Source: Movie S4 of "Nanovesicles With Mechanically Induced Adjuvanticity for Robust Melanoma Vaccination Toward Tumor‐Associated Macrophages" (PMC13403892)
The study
The authors make polymer nanovesicles whose surface carries helical polymer chains of different lengths, to vary vesicle stiffness, and test how macrophages respond to them. The nanovesicles are meant as carriers for a melanoma vaccine.

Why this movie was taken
It is one of a series with the same layout, each testing a different treatment. Here cultured mouse RAW264.7 macrophages (M2-like, induced with IL-4, according to the methods) receive P-P20, the vesicle with the shortest added chains, in calcium-containing medium. Left: no inhibitor, GsMTx4(-). Right: pre-treated for 30 min with 3 µM GsMTx4, an inhibitor of the mechanosensitive channel Piezo1, GsMTx4(+). Green is Fluo-4, a dye that brightens when intracellular calcium rises. Live confocal imaging, one image every 15 s for 10 min; printed clock 00:00:00 to 10:00:100. Scale bars 10 µm. Plots of fluorescence change (F-F0) over time are printed above the cells. Whether the first frame precedes vesicle addition is not stated.

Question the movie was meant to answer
Does Fluo-4 fluorescence in macrophages change over 10 min with P-P20, and does GsMTx4 pre-treatment make a difference?

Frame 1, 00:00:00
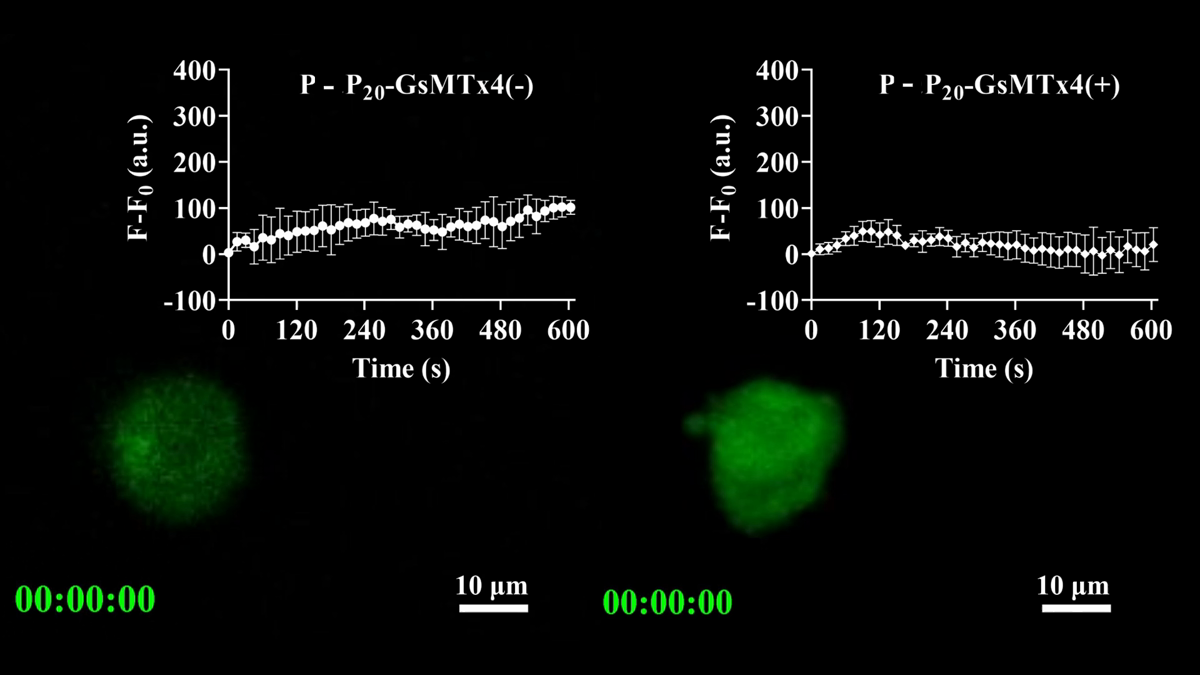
A macrophage normally holds its cytosolic calcium near 100 nM, roughly ten thousand times below the medium, because pumps export calcium or load it into the ER. Piezo1 can breach that barrier: membrane tension opens this cation channel and calcium flows in. A macrophage gripping and wrapping nanovesicles bends and stretches its membrane, so P-P20 contact could plausibly open Piezo1, and vesicle stiffness may set how strongly. GsMTx4, a spider-venom peptide that sits in the outer membrane leaflet, blunts this gating, though it also affects other mechanosensitive cation channels. The calcium in the medium makes influx possible, but ER release could also brighten Fluo-4.

At the start, both macrophages show dye throughout the cell body. The untreated cell is round, dim and grainy, with a slightly brighter patch on one flank; the GsMTx4-treated cell is brighter, angular, and bears a small knob, perhaps a bleb or short protrusion. That brightness gap does not show higher calcium in the inhibited cell, since single-wavelength Fluo-4 also varies with dye loading, cell thickness and focus. Each cell's change from its own start is what counts. This may not be a true pre-vesicle baseline, and the printed plots already cover the full 10 min, so they summarise the recording rather than describe this moment.

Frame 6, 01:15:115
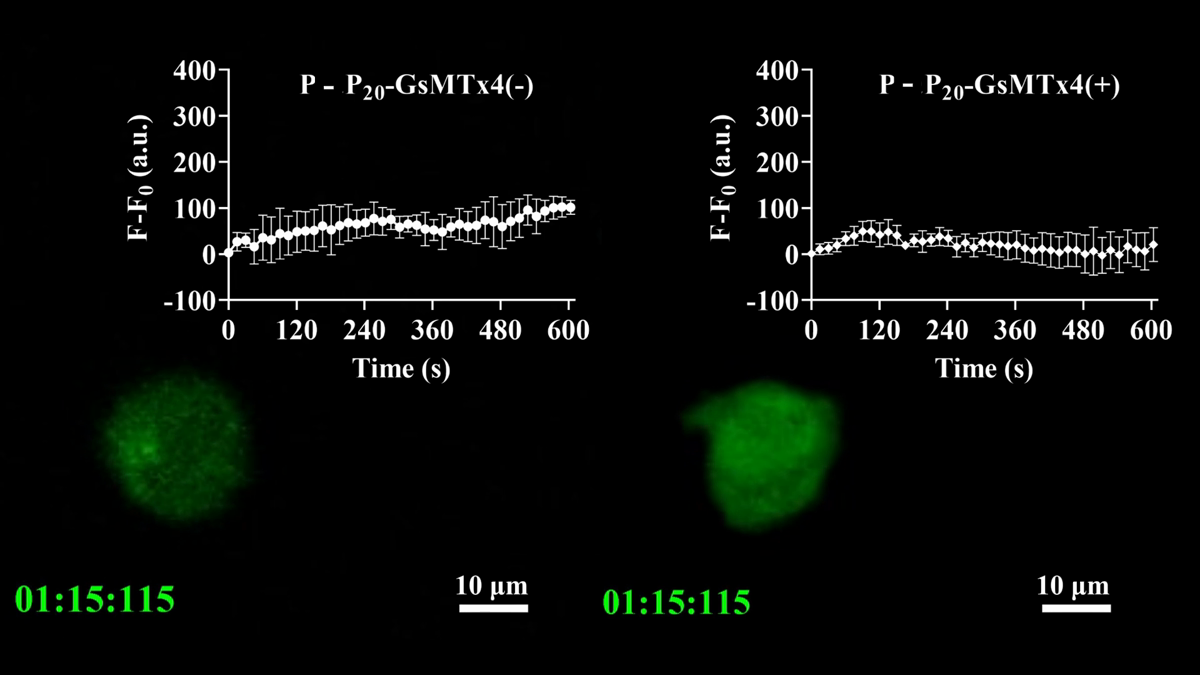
Neither macrophage mounts a clear calcium response in the first 75 s. A large opening of Piezo1 or a burst of ER release would be expected to brighten Fluo-4 through the cell within seconds, yet the untreated cell stays dim and grainy. Its flank patch only flickers, perhaps where dye is trapped in organelles or the cell is thicker. The plotted averages do rise slightly in both conditions over this period, with no clear separation, so this early drift gives no evidence of a GsMTx4-sensitive influx.

The GsMTx4-treated cell does remodel its edge: within about 45 s the knob broadens at its base into a blunt, wedge-shaped extension, which then persists. This favours a protrusion or ruffle, probably pushed out by actin, over an isolated round bleb, although part of it may have moved into focus. Macrophages ruffle without stimulation, so it need not be a response to P-P20, but the inhibited cell clearly remains motile.

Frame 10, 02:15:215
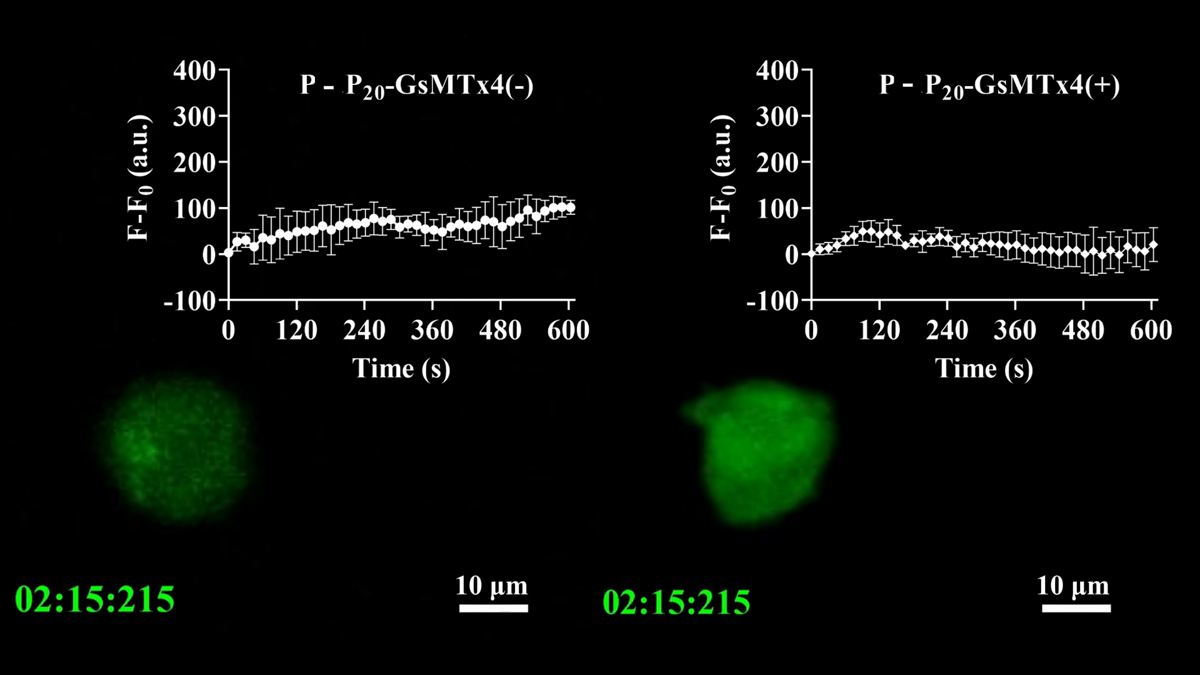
Still no calcium surge in either macrophage. The untreated cell keeps its dim, grainy Fluo-4 signal, and the flank patch looks more extended now, but it has faded and returned between neighbouring images, so it is not evidence of a local influx. The GsMTx4-treated cell brightens slightly at most, within what thickness or focus could produce.

The plotted averages reach similar small gains by about 135 s, near 50 units with overlapping error bars. If that shared rise is real calcium, a source that GsMTx4 spares could explain it, such as slow ER release or another entry route; incomplete block or drift in the dye signal would look the same. A Piezo1 contribution is therefore not distinguishable yet.

The inhibited cell's protrusion neither advances nor collapses, while its far and lower margins draw in slightly. Actin probably still supports the extension as the cell body rounds up a little, though a small focus shift could contribute.

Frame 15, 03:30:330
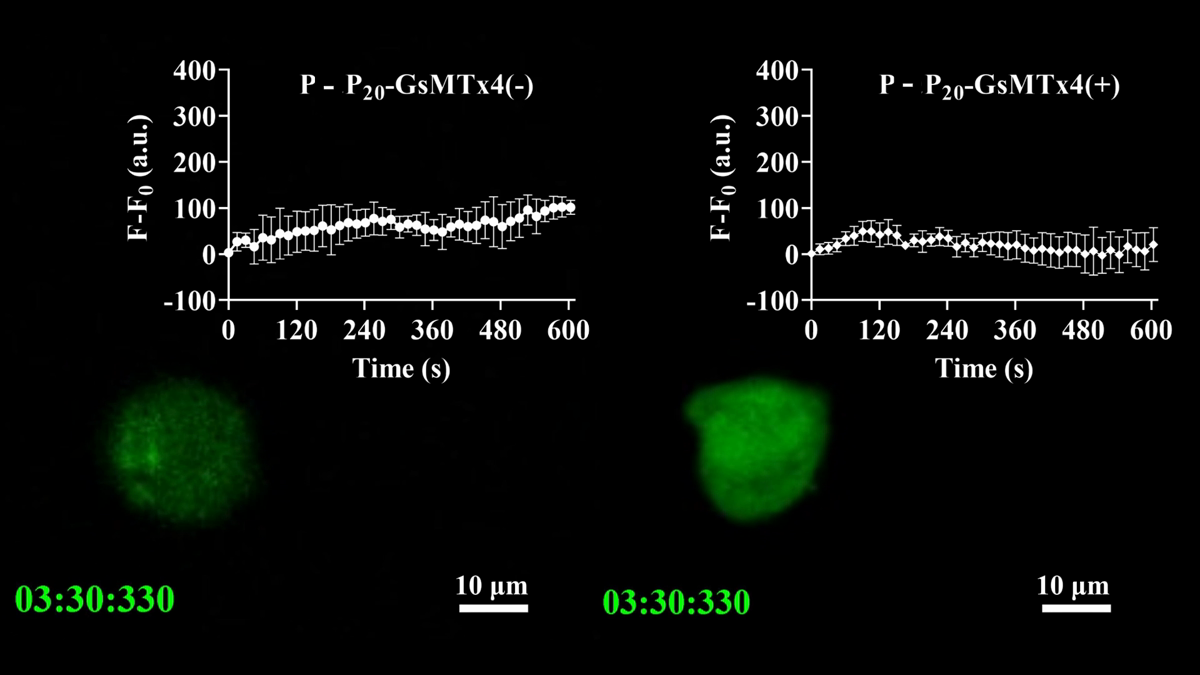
The two plotted averages begin to part here, though neither pictured macrophage shows a calcium surge. By about 210 s the untreated average has crept to roughly 65 units, while the GsMTx4 average has slipped from its peak near 50 to about 30. A small mechanosensitive influx might sustain the untreated signal while pumps clear an early, GsMTx4-insensitive rise. Yet macrophages given only PBS in the companion recording also differ by about 25 units at this time, so the inhibitor may lower resting entry or dye signal whether or not vesicles are present. The untreated cell stays dim, its flank patch still flickering. The treated cell runs against its falling average and is now about 9% brighter than at the start, so dye loss does not dominate in this cell.

The treated cell gradually fills the notch above its protrusion, turning the pointed wedge into a broad, blunt shoulder continuous with the upper margin. Actin-driven spreading of a ruffle probably explains this. A tiny projection also appears on the opposite lower margin and persists to this frame, perhaps a short filopodium or retraction remnant. Edge remodelling thus continues without a visible calcium surge.

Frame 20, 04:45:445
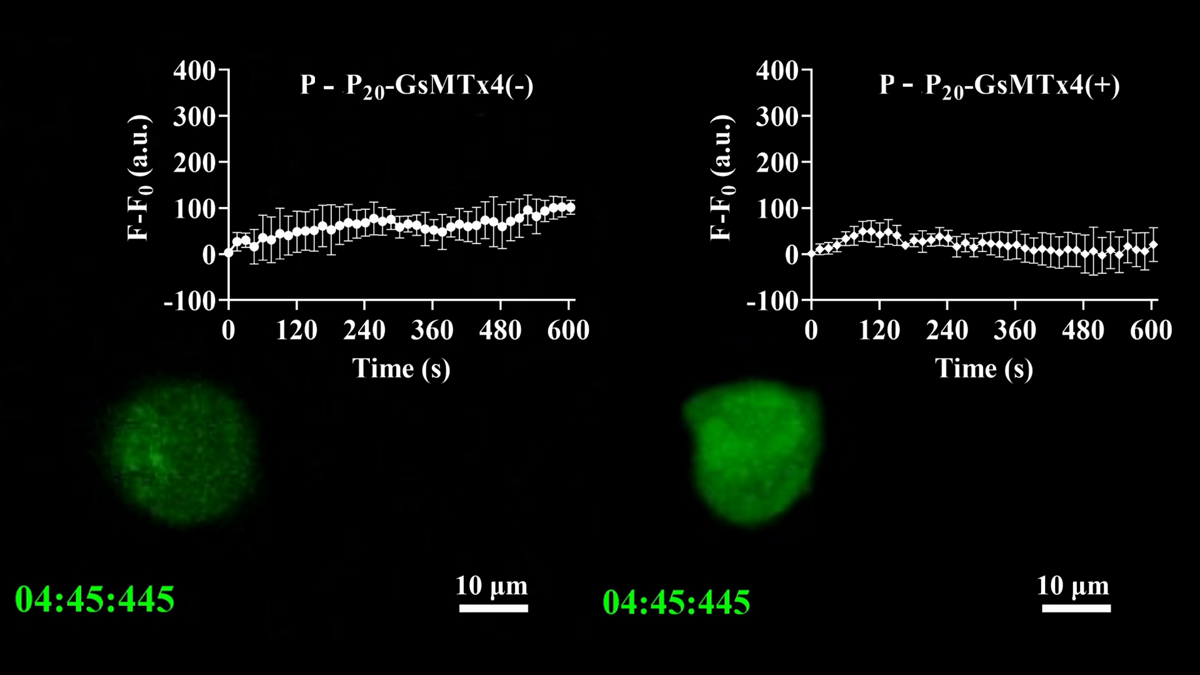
Untreated macrophages hold a modest rise in Fluo-4 signal while the GsMTx4-treated average stays low: about 75 against 15 units at 285 s. The error bars clear each other at this point, though they touched or overlapped over the preceding minute. A small, GsMTx4-sensitive calcium entry would fit, but PBS macrophages in the companion recording are also about 35 units apart by now, so any vesicle-dependent part of the gap is smaller than it looks. Piezo1 usually inactivates fast (time constant about 12 ms for the mouse channel in one cell line, PMC6349400), so a slow plateau would probably need repeated openings at scattered membrane contacts, balanced by calcium pumps. The pictured untreated cell does not show a plateau plainly, since it stays dim and its flank patch merely flickers.

The treated macrophage has brightened further, unevenly, to about 13% above its start, opposite to its group's falling average. It also shifts its body slightly: its far side draws in by about 1 µm, the side beneath the shoulder and the lower margin bulge a little, and the tiny projection shrinks to a faint bump. Cortical contraction could be moving cytoplasm toward the shoulder side, though stage drift or refocusing may contribute. The shoulder itself holds, so its actin support probably persists.

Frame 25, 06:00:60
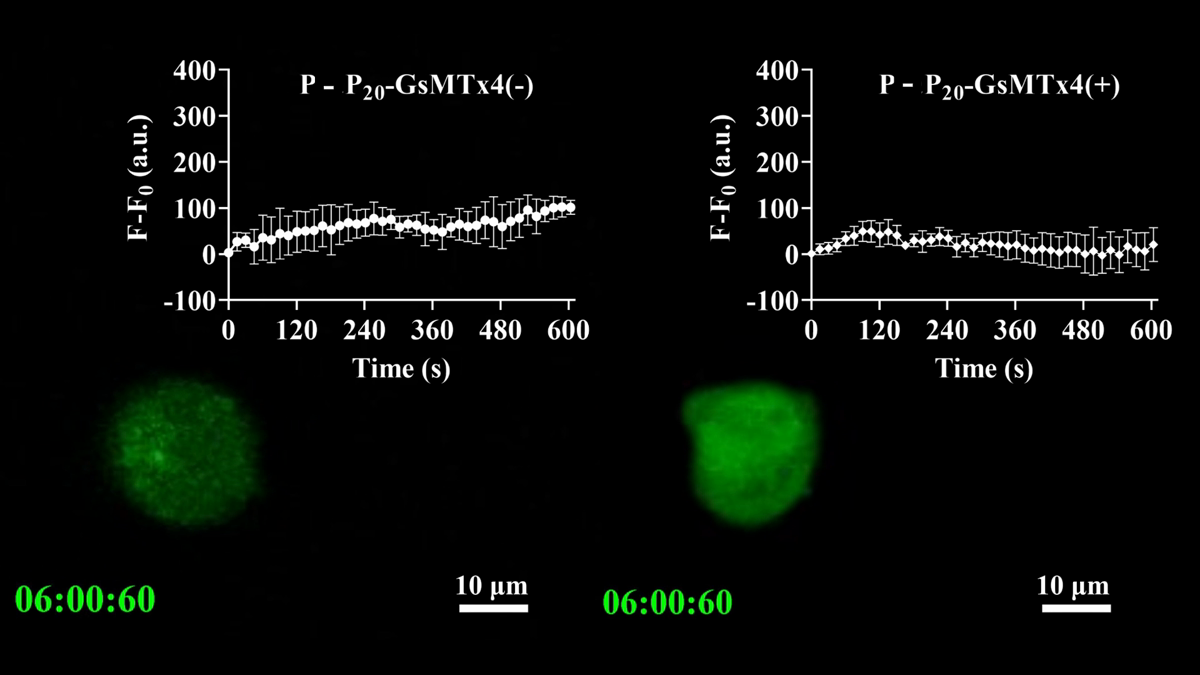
The gap between conditions narrows: the untreated average falls from about 75 to 50 units by 360 s, while the GsMTx4-treated average stays near 20, and the error bars overlap again. The higher untreated signal was therefore not a steady plateau, which weakens my earlier picture of sustained channel openings balanced by pumps. Calcium entry may have waned while pumps cleared the excess, but with so small a signal, cell-to-cell variation could do the same. The pictured untreated macrophage does not follow the falling average: its grainy signal swells to about 9% above the start near 330 s and is still about 6% above it at 360 s. Its outline also widens slightly, so it may be spreading, or the focal plane may have shifted.

The treated macrophage stays 10-15% brighter than at the start. It rounds its pointed shoulder tip into a blunt lobe, leaving a clearer indentation beneath it. Actin at the tip is probably reorganising as the ruffle matures or folds back. Small dim spots stand out near its far lower margin, possibly vacuoles or endosomes that exclude the dye, though without a membrane or cargo marker they cannot be linked to P-P20 uptake.

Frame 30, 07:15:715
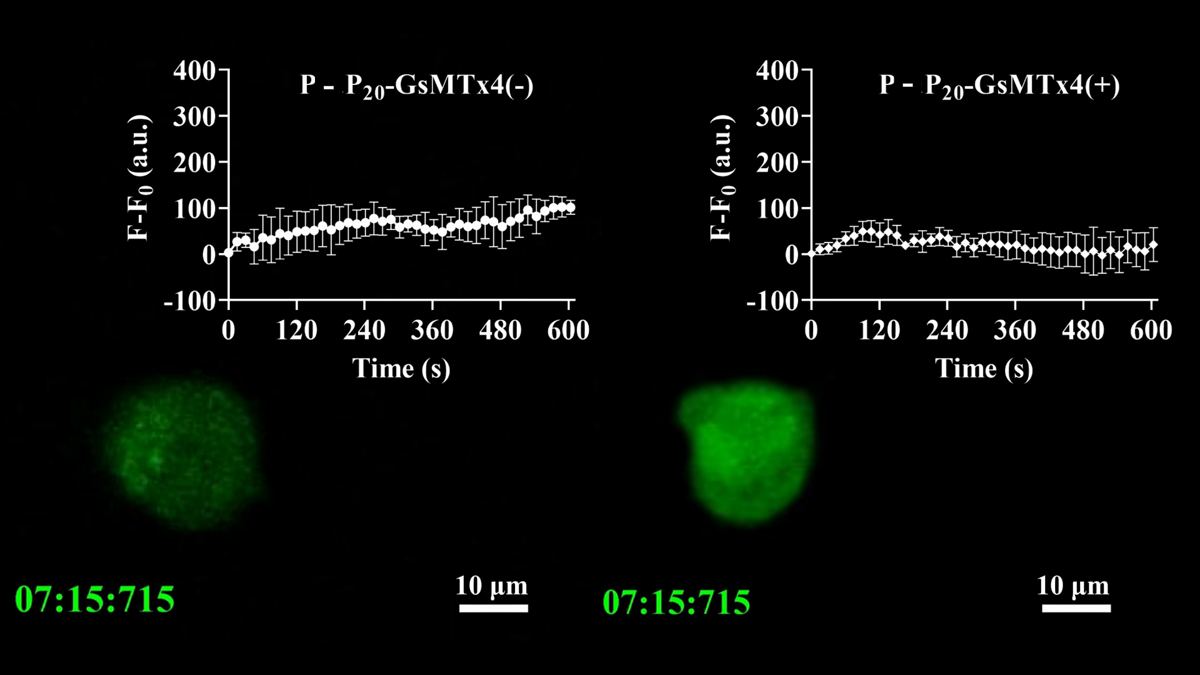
The untreated average stops falling and turns up slightly, from about 50 to 60 units by 435 s, while the GsMTx4-treated average drifts down to about 5. Calcium entry in untreated macrophages may therefore fluctuate rather than simply wane, as new vesicle contacts load the membrane at different times. That is a guess, because the error bars are wide and each pictured cell moves against its own average. The untreated macrophage dims by about 9% between 360 and 435 s, staying grainy, with a slight corner on the margin opposite its flank patch. The treated macrophage brightens to nearly 20% above its start, so it is not typical of its group. Higher calcium, or more dye in the focal plane, could explain its gain.

The treated macrophage pushes its lobe a little farther out, deepening the indentation beneath it, while its far margin draws in and the last faint bump there disappears. Extension on one side with withdrawal on the other suggests weak polarisation, probably actin assembly in the lobe and cortical contraction opposite, though slight drift may contribute. This remodelling evidently needs no large calcium rise. The dim spots blur, perhaps by moving out of focus.

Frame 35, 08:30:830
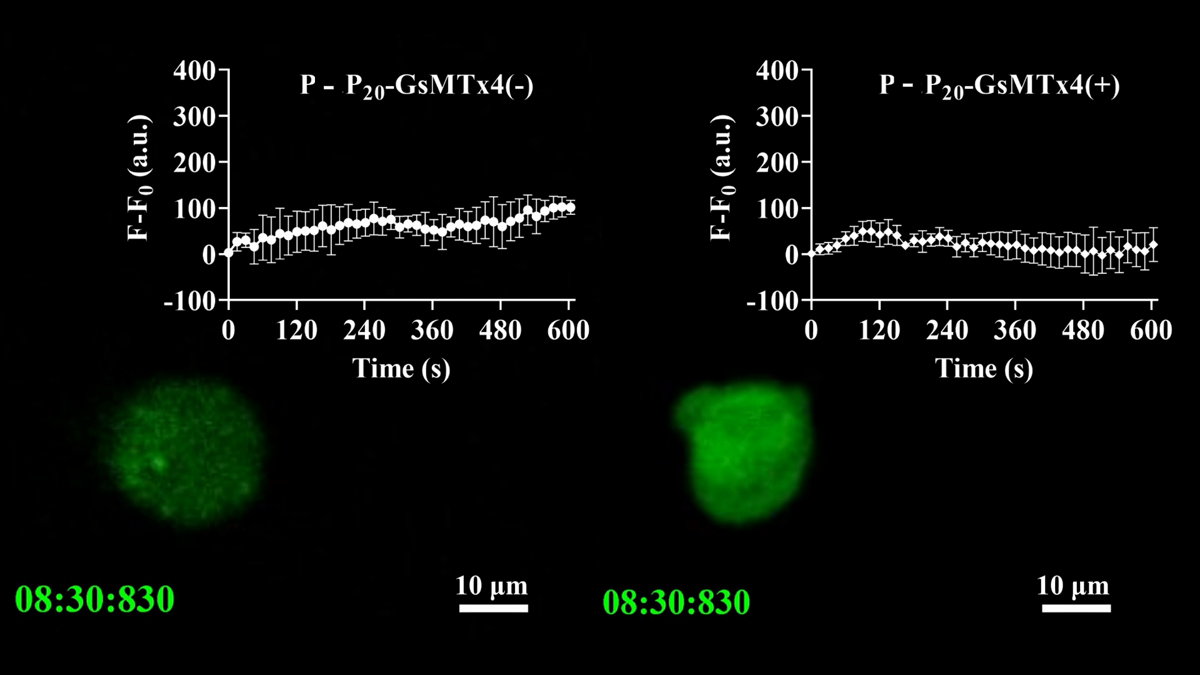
Untreated macrophages regain a modest Fluo-4 signal, but in no steady climb: their average rises to about 70-75 units, dips near 60 around 480 s, then recovers to about 75 by 510 s. The GsMTx4-treated average hovers around zero. Intermittent, GsMTx4-sensitive calcium entry would fit, but PBS macrophages in the companion recording are also about 50 units apart by 480 s, so much of the gap may not need vesicles.

The pictured untreated macrophage wavers within several per cent of its starting signal, as PBS cells also do, so it shows no clear whole-cell rise. Within its flank patch, one bright spot has kept its place in the cell since at least 03:30 while its intensity varies. Elementary calcium puffs usually last under a second, so this is more likely dye concentrated in an organelle, although repeated local release there is possible. The cell withdraws its small opposite corner, yet its outline is now about a tenth larger in area than early on; it may be spreading, unless the focal plane has moved.

The treated macrophage is about 20% brighter than at the start, so its group's flat average does not describe it. It keeps its lobe, now set off by a shallow notch in the upper margin, while its far lower side draws in slightly. Its weak polarisation therefore persists, probably through continued actin and cortical remodelling.

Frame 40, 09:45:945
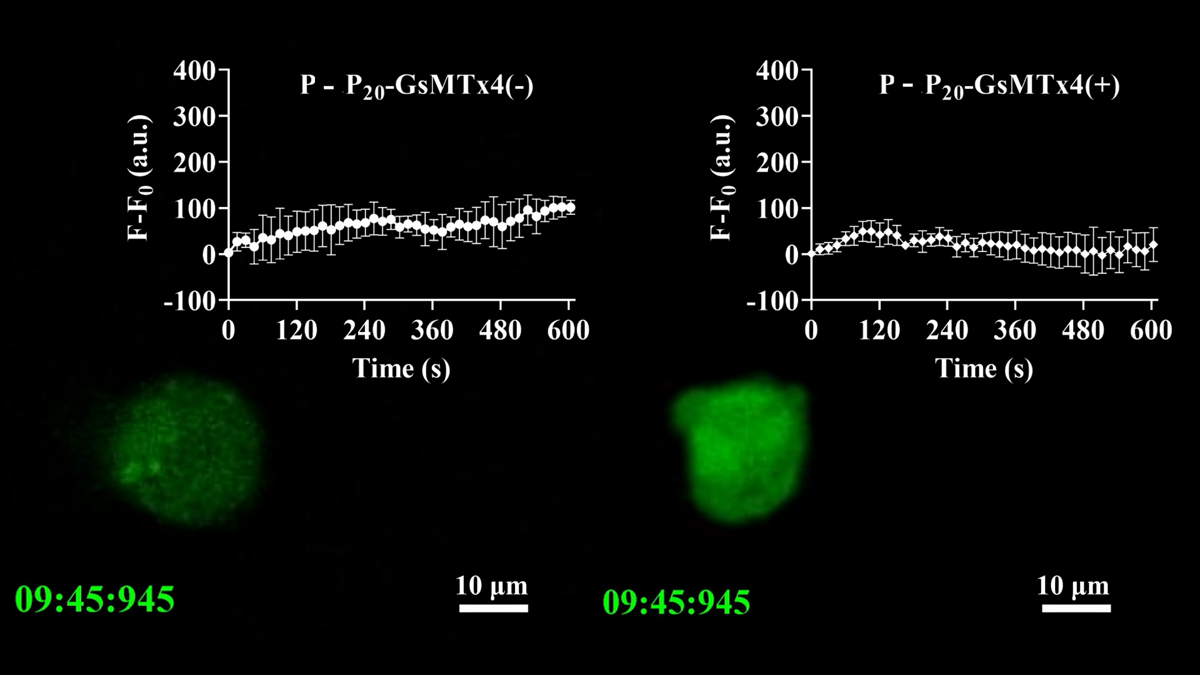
Untreated macrophages now hold a higher Fluo-4 signal than GsMTx4-treated ones: their average climbs unevenly from about 75 to 100 units by 585 s with narrower error bars, while the treated average stays between about 0 and 20, and the bars no longer overlap. This is the clearest effect of the inhibitor, perhaps through a small mechanosensitive calcium entry that builds up as vesicles load the membrane. However, PBS macrophages also part by some 55-75 units this late, so most of the difference may be vesicle-independent, and there is still no surge.

The pictured untreated macrophage brightens briefly through the whole cell body, to about 10% above its start at 540 s, then loses that gain within one 15 s interval. A small calcium transient could do this, but so could a focus shift, since PBS cells waver by several per cent. One flank spot still keeps its place, favouring trapped dye over calcium puffs. Beyond that flank, a faint haze of dye strengthens from about 09:00 and persists, probably a thin ruffle or lamella, partly out of focus.

The treated macrophage reaches about 24% above its start, most strongly in the cytoplasm beneath its lobe. It keeps the lobe while its upper margin bulges slightly, its far side draws in and its opposite upper corner stands out as a small knob. Its edge therefore continues remodelling despite the inhibitor.

